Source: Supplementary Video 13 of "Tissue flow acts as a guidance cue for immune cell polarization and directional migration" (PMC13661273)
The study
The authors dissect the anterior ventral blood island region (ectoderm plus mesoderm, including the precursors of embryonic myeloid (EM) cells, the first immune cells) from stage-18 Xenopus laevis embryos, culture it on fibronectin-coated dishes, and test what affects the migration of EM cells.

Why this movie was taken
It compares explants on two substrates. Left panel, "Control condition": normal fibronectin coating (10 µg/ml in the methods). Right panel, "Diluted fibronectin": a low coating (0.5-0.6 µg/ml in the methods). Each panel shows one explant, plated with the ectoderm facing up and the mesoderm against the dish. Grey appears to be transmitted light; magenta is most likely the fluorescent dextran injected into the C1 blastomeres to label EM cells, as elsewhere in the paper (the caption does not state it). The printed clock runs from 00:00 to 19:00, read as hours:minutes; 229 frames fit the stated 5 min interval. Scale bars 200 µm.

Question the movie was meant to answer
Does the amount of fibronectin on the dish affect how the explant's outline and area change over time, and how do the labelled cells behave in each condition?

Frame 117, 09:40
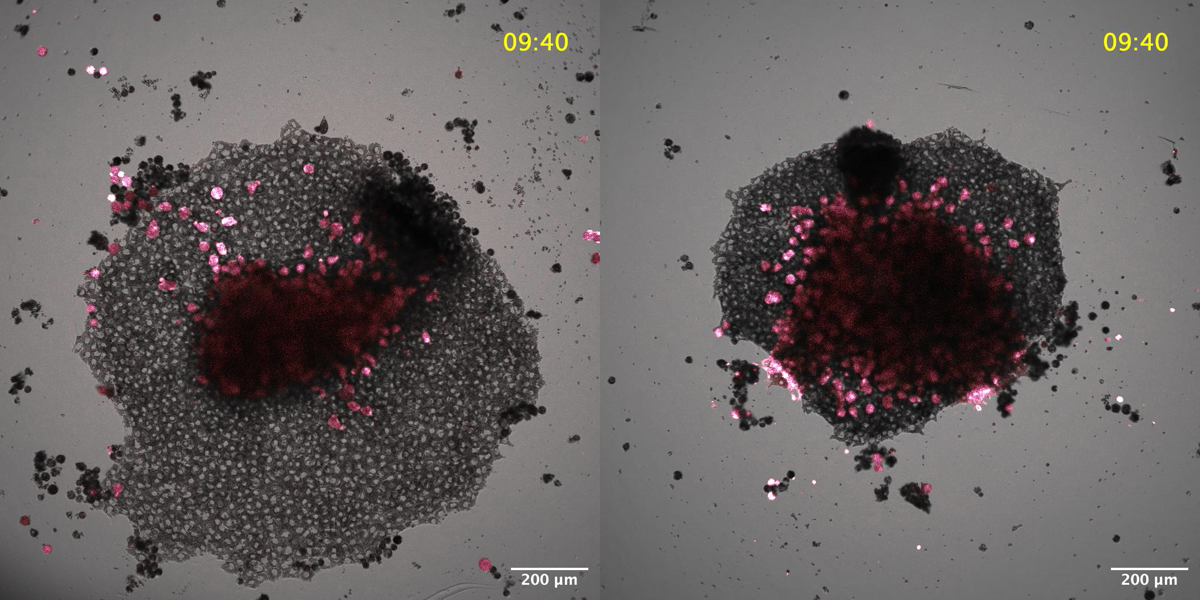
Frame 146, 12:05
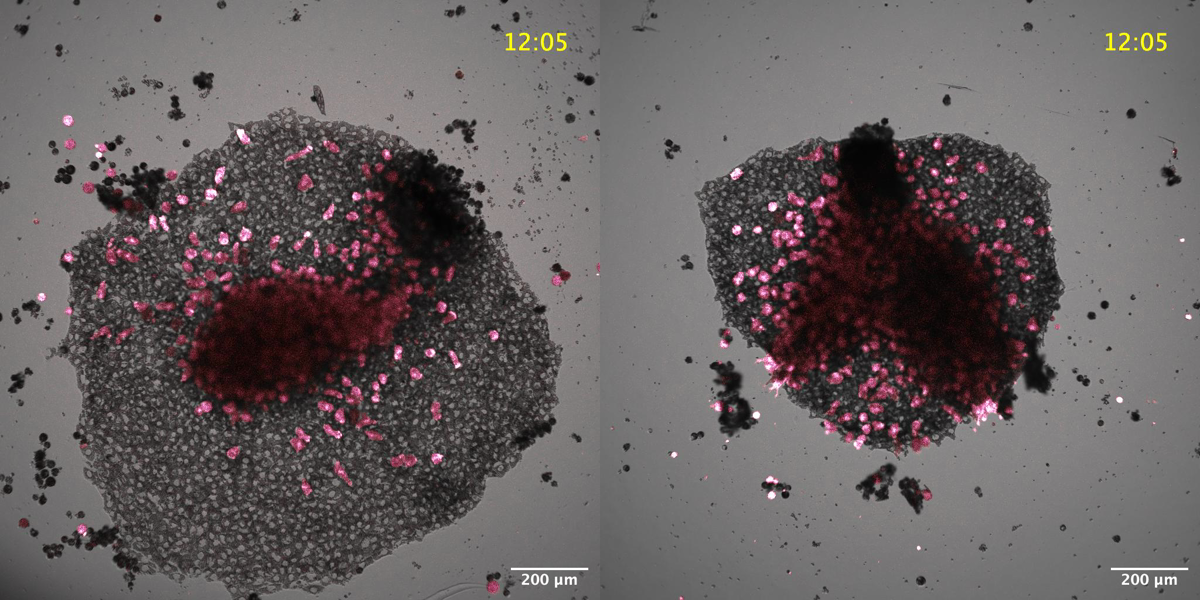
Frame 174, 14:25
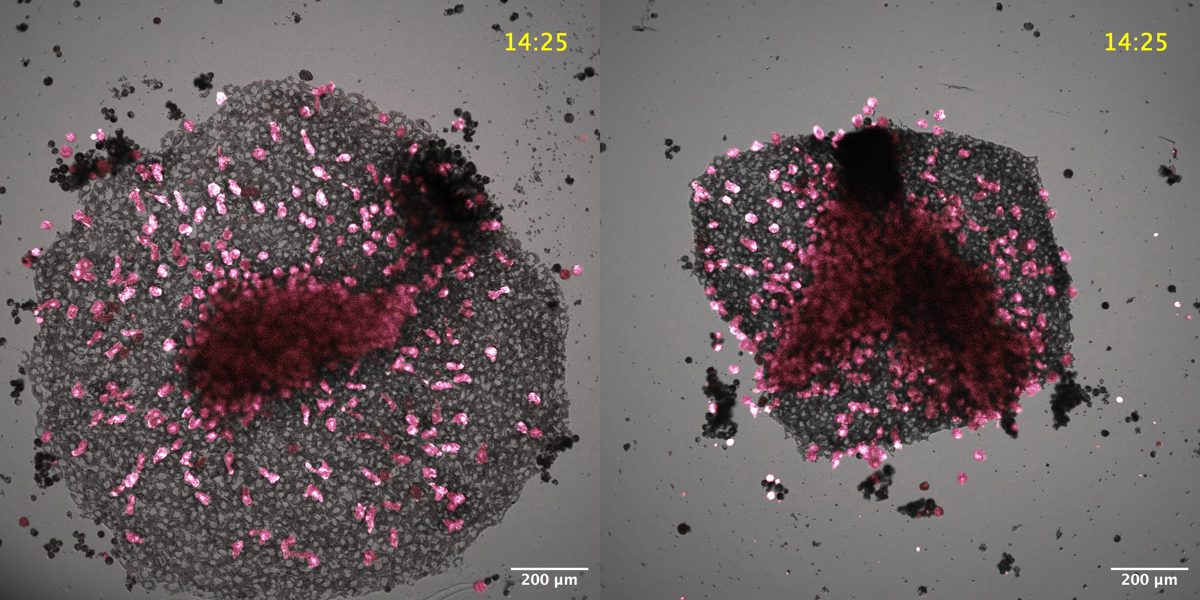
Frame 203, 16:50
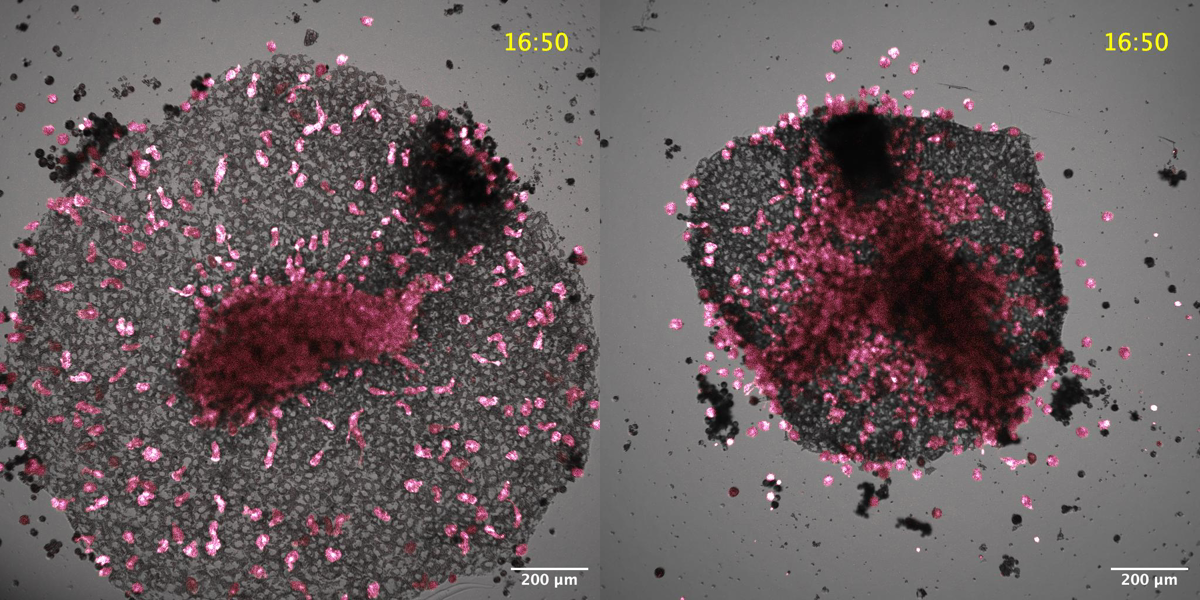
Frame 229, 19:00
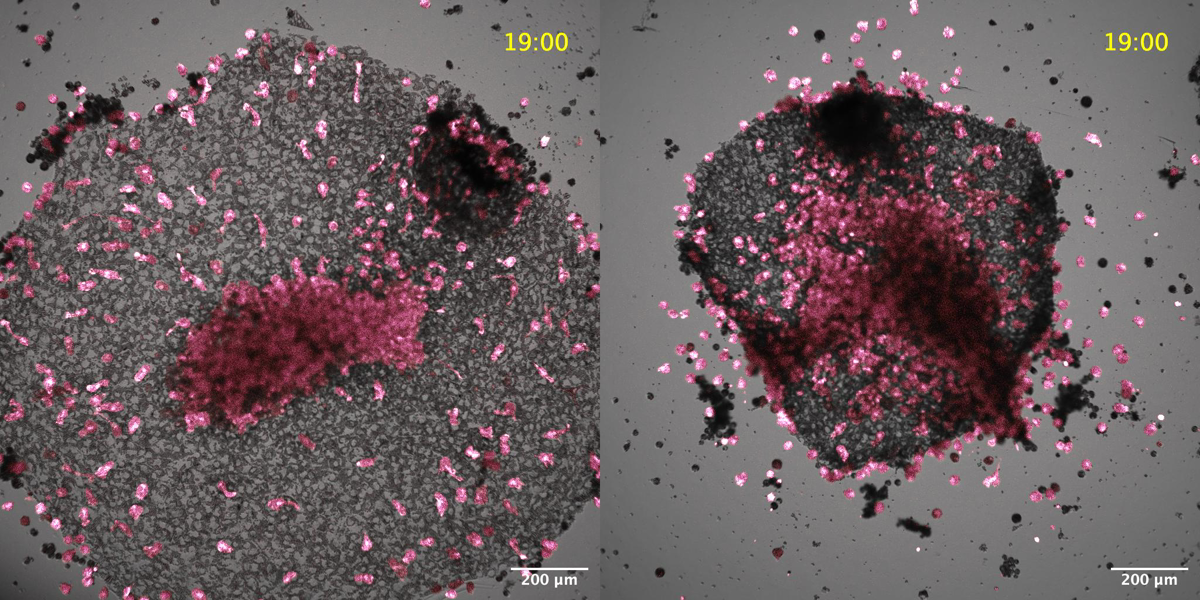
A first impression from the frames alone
Labelled cells leave the low-fibronectin sheet in large numbers while the sheet itself stalls. Labelled cells line the margin and then lie outside it on several sides, up to about 200 µm away, on a coating where the tissue barely advances. The myeloid precursors may thus need less fibronectin than the mesodermal sheet, or may crawl without strong integrin adhesion. Crowding in a small sheet or simple detachment of rounded cells are real alternatives. A related control explant (Supplementary Video 12) also has labelled cells outside.

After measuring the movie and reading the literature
Immune cells crowd and leave a small sheet
In one frog tissue explant on a weak fibronectin coating, about fifty labelled immune-cell precursors left the tissue and wandered singly over the dish, and much, though perhaps not all, of the difference from a normal coating is that the small sheet brings more of them to its edge sooner.

The observation holds in the one low-fibronectin explant available. From about 14 h, labelled embryonic myeloid cells line the margin and then lie beyond it on nearly every side. Cells 10-150 µm outside the outline rise from 4 to 54 between frames 150 and 229 (1.2 to 13 per mm of margin), against 5 to 12 (1.1 to 3.6 per mm) in the control.

No other opened movie shows a second whole low-fibronectin explant, and there is no wash or integrin test, so the cause cannot be settled here.

Most outside cells move on their own: 36 of 52 tracks moved more than 15 µm, at a median 1.74 µm/min, with headings pointing nowhere in common (coherence 0.014), beside fixed debris; 16 of 52 were nearly static. They are rounder than cells in the sheet (aspect ratio 1.17 against 1.30). Drift is thus a poor main explanation. How they hold the dish is unseen.

The inference that low fibronectin favours these cells over the sheet is only partly supported. That they can crawl there is seen. That the coating makes each more likely to leave is not shown. Both explants end with similar numbers of labelled peaks (457 and 468), but the small sheet brings them to the edge earlier: 13 per mm just inside the margin at frame 150, against 2.5. At equal edge exposure (edge cells per mm summed over time from frame 60) the diluted explant had 2.1-2.7 exits per mm and the control 3.4, in nine of nine settings.

Several results speak against crowding as the whole answer. The diluted explant ends with about 1.8 times the control's exits per exposure. If exposure is counted only from frame 150, its gain is about twice the control's (5.7 over 61 units, 2.5 over 66; by hand). On that basis its rate is 0.064-0.097, against 0.038 in the control, 0.082 in the unscratched explant of Video 17 (10 cells) and 0.020 in the scratched one (5 cells). Crowding therefore takes a 4.7-fold difference down to between none and 2.5-fold. Retraction of a weakly held sheet may supply the rest. The scratched sheet, stalled with 67 cells at its edge yet only 5 outside, shows that stalling alone is not enough and may hint that the cells need some fibronectin.

The source paper, the nearest work I opened, supplies most of the biology: round, low-adhering free cells, myosin changing across the boundary, unchanged speed on dilute fibronectin, and dispersal in embryos without it. Its figures could not be viewed. What is left is a count of spontaneous exit that its text does not give.

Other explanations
1. EM cells need less fibronectin than the sheet, or crawl with weak integrin adhesion. Seen: 36 of 52 outside tracks motile on the dilute coat. Untested: integrins, the amount of fibronectin needed, matrix laid down by the cells. The paper already argues for low adhesion and unchanged speed. Against it: on scratched ground in Video 17 only 5 cells lie outside while 67 line the edge at the last frame, which may mean that they do need some fibronectin. True as a property about 40%; main cause of the larger number about 12%.
2. Retraction or loose margin squeezes cells out on low fibronectin. The paper reports retractions and slippages and a reviewer reply calls an edge cell 'expelled' by contraction. It fits the remaining up to 2.5-fold difference; not measured against exit events here. About 20% as main cause, more as contributor.
3. Passive detachment and drift. 16 of 52 tracks are nearly static and some of these are debris-bound; against, the 36 movers with coherence 0.014 beside fixed debris. About 5%.
4. Stalling alone suffices. Against: the scratched sheet stalls (1.17 to 1.29 mm2, frames 100-241) with about 1/mm outside, although its exposure is lower and the ground differs.
5. Detection or display artefact: cells are plain in raw frames. About 1%; exact counts are less certain.

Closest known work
PMC13661273 (opened; source and nearest): same cells, round and weakly persistent outside the ectoderm, motility kept on dilute fibronectin. Its free cells come from fragmented explants. Left as new: only a count of spontaneous exit in one low-fibronectin explant, with edge crowding as a likely main reason.
PMC10427406 (opened, passages): macrophages cross non-adhesive PEG gaps between fibronectin areas in random walks; differs in cultured macrophages, mesenchymal shape with podosomes, and need for prior matrix adhesion.
PMC6167950 (search abstract only): macrophages in integrin-independent amoeboid mode in low-density matrix; 3D collagen.
PMC6262406 (search abstract only): challenges adhesion-independent leukocyte migration.
PMC13607135 (search abstract only): Xenopus primitive myeloid migration and metabolism in embryos; no substrate test seen.

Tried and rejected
Claim that exit per edge cell is equal on both coatings: dropped, since it holds from frame 60 but not from frame 150 (hand calculation). Counting crossings by track: 4 diluted, 0 control; linking fails at the crowded edge, not used as a rate. A looser outline hid outside cells; replaced, though the lower corners are still bridged. The paper's Fig 4b speeds (0.14 µm/min) are about ten times lower than its other figures; not used. Videos 14 and 15 are direction maps, unfit for counting. Video 12 judged by eye: cells outside in the control at top, few or none in the heparanase and PTX panels. Folders of movies I had not opened were already in the sandbox; not measured.

